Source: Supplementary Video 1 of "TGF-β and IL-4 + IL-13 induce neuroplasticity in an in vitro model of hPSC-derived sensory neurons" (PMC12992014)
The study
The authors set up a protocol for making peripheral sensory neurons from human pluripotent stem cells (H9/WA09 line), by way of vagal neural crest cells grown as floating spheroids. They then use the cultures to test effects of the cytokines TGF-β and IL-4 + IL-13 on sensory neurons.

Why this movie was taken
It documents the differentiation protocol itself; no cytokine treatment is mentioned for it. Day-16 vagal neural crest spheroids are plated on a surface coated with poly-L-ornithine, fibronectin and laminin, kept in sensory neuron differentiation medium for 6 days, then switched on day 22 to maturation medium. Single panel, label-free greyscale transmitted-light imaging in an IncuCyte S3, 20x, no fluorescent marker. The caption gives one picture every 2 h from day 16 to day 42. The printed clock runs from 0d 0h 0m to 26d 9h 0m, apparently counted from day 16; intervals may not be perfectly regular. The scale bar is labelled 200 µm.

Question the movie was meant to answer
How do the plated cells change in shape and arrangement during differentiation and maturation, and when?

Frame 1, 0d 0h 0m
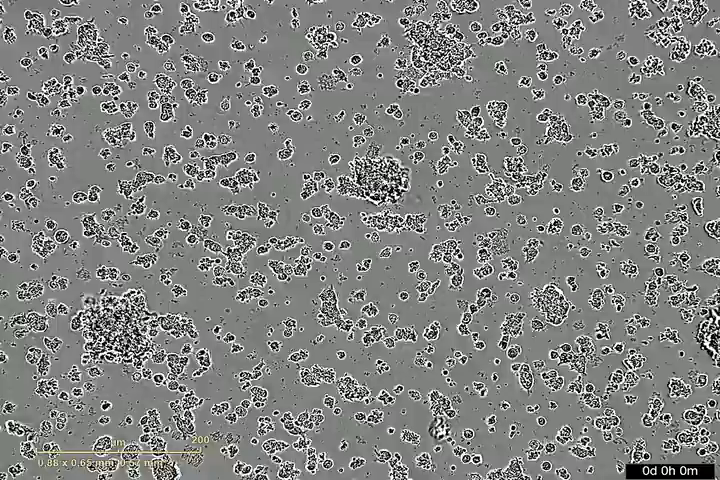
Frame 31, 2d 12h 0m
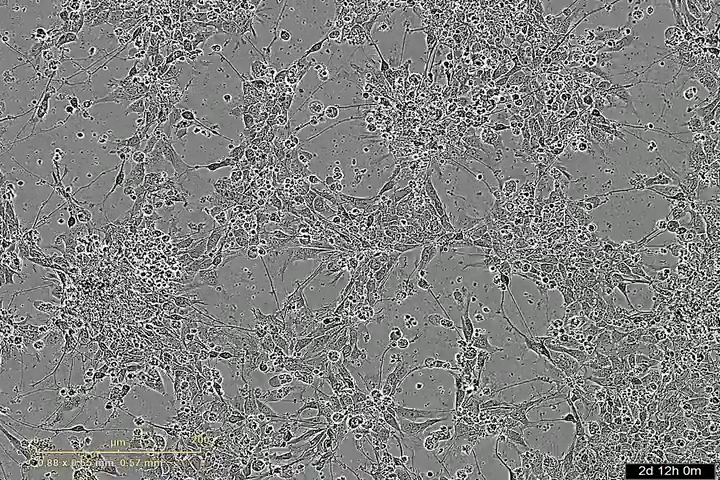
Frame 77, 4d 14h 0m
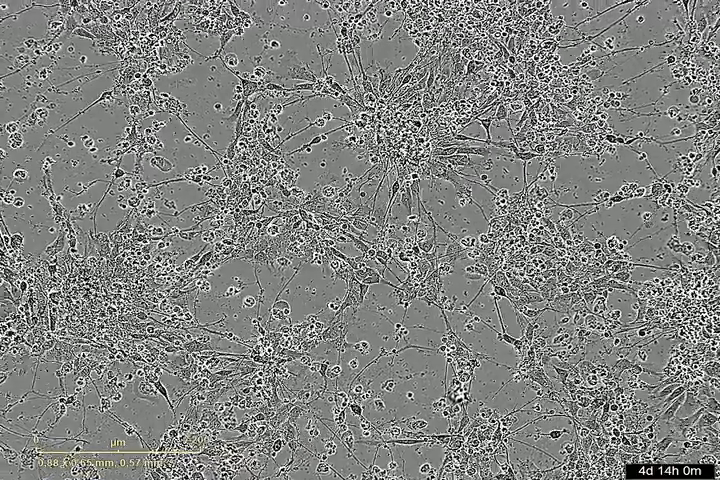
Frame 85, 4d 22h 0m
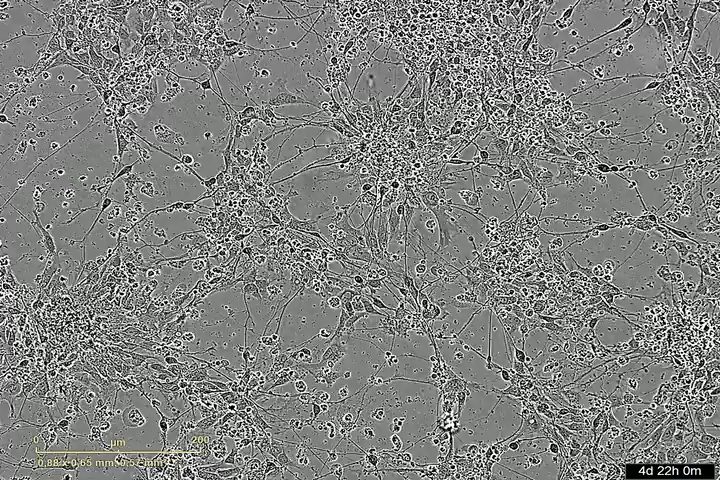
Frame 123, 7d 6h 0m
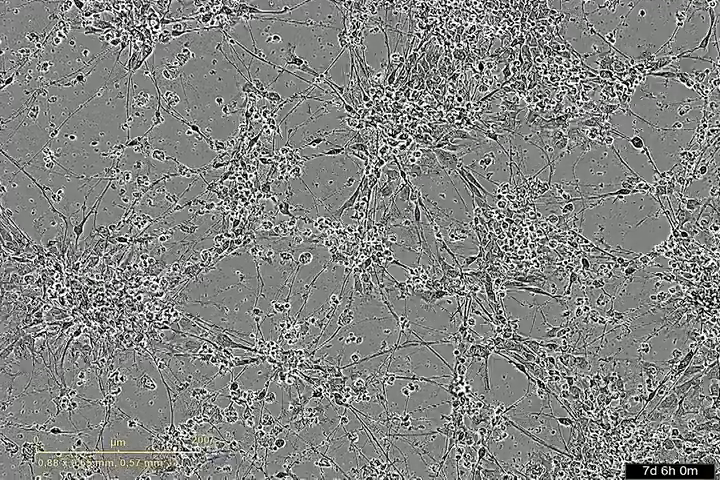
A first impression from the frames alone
Leftover spheroid pieces at plating appear to seed most of the later hubs. Seen: the few large aggregates at 0d lie near the places where the left radial cluster, the upper central cluster and the right-hand cluster later stand, and the left one can be followed through spreading, a band stage and re-condensation into a mound of roughly the original size class. The lower-right hub is an exception, with no large aggregate there at plating. Inference: incomplete dissociation may pre-pattern the ganglion-like layout, and the founder group may spread and then regather instead of mixing fully. This matters for well-to-well variation in the cytokine assays.

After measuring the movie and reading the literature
Plating clumps shape nerve-cell clusters only for a while
In this one movie, only 1 of 4 large clumps present at plating could be followed to a separate cluster at the end, while the general pattern of crowding at plating stayed weakly visible for about 19 days and then disappeared as clusters merged and moved.

What could not be tested comes first. Whether cells of a founder clump regather unmixed needs labels; whether this repeats needs other fields; no force was measured. One test went against the finding: late density peaks are no nearer the large clumps than random points are (p=0.24-0.71, 5-8 hubs, low power).

The question is whether clumps left at plating decide where ganglion-like hubs stand weeks later. The stage jumps, and frames 284-314 show another field, hiding about 31 h. A debris spot seen from frame 1 confirms the registration, with late errors of 11-25 px corrected.

One of four large clumps supports the first reader. The left clump attaches, spreads as a radial sheet, narrows to a band at the field edge and rounds up into a mound of broadly similar size, about 105 um from its start. The upper-centre clump's site is dense to 14 days, then becomes bare substrate crossed by cables. The top clump's site lies in a mass reaching beyond the view and later thins. The right clump is often out of sight, and the late right hub arises when a small cluster fuses with a band. The supposed lower-right exception is outside the usable field at plating.

Across the field, crowding at plating predicts later crowding, falling from r=0.50 at frame 17 to 0.14 at frame 425 (19d 21h), and no longer at frame 440 or after. Two other measures show the same decline, though covered area is borderline at frames 400 and 425. With the four clumps masked, all three measures stay above chance to frame 415, so general crowding matters as well as large clumps. The late effect is small (2-6% of variance) and tests were not corrected for number; one masked value at frame 460 has p=0.045. Late frames still match each other (480 v 581, r=0.81-0.86), so the loss is not blindness of the measure.

For this field, the best account is a weak, temporary imprint followed by merging. Neurite tension and adhesion are a guess from published cultures. Amplified density differences are known from a cortical model, and human sensory neurons plated as single cells also form ganglion-like clusters.

The paper cites the video for early sprouting, but its Figure 1A shows large cores with radial outgrowth at days 22 and 40. Firing rate and calcium data say nothing about layout. Any effect on the cytokine assays is untested. What may be new is only the measured duration of the imprint, in one field.

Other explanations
1. Large leftover clumps each seed one lasting hub (the first reader). Seen for 1 of 4 (A). Against: B's site empties, C's mass joins a larger one and its site thins, D cannot be followed and its late hub is a merger; hub distances p=0.24-0.71; memory survives masking the clumps. Likelihood 0.1 as a rule; about 0.8 that A and the left mound are one continuous structure.
2. Founder cells spread and regather without mixing. Not testable label-free. Window tracking has mean correlation about 0.3 in dense patches, its forward debris check ended about 32 px off and the backward one stopped at frame 90, so it is not used as lineage evidence. Likelihood 0.15.
3. Chance in a crowded field. Can explain nearness of C and D to later hubs; does not explain the density correlation to 415 in three measures. Likelihood 0.1 for the whole, 0.4 for C and D.
4. Stage drift or the spliced field makes false matches or false loss. Jumps are real; the debris and the 283-334 match argue against. Likelihood 0.05.
5. Cells entering from outside the view build hubs. Plausible for the upper mass, lower-right hub and part of the left band. Likelihood 0.3 as contributor.

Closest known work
Nearest opened: PMC3222678 (passages): rat hippocampal clusters merge as neurites bundle, clustering 'regardless of their initial density'. Same: merging with bundling. Differs: small patterned areas, rat brain cells.
PMC3904852 (passages): locust neurons seeded at random; tension along neurites leads to large clusters and thick bundles. Same late sequence; differs in species and dispersed start.
PMC6783273 (passages): model in which migration amplifies statistical variation in local density into clusters, plus rat cortical cultures. Closest to the density memory; differs in cell type and random seeding.
PMC6176946 (passages): hiPSC sensory neurons plated as single cells form DRG-like clusters with radial projections; CXCR4 inhibition evens them out. Shows clumps are not required.
PMC9651921 (passages): the group's earlier protocol dissociates day-16 spheroids with EDTA before plating on the same coating; leftover clumps would be expected if the movie did so, which the present paper does not state.
PMC4448751 (title and opening only): adhesion and enteric ganglion size.
Left as new: only the measured duration of the plating-density imprint (about 19 days, one field) in human neural-crest sensory cultures. I found no paper mapping late hubs to plating clumps there, in a limited search.

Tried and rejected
Chained registration without handling the jump gave a false offset of over 200 px; replaced by a join at 283-334 plus debris check. A check returned nothing. Density maps at a fixed display range saturated. Window tracking for lineage rejected (32 px forward debris error, backward debris lost at frame 90). Automatic mound area rejected: objects merged. Lower-right hub as counter-example rejected: outside the usable field at plating. My first statement that memory ends at 17-18 days was corrected: frames 400-425 are 18d 18h to 19d 21h, and a check places the loss between 425 and 440 unmasked, 415 and 425 masked.

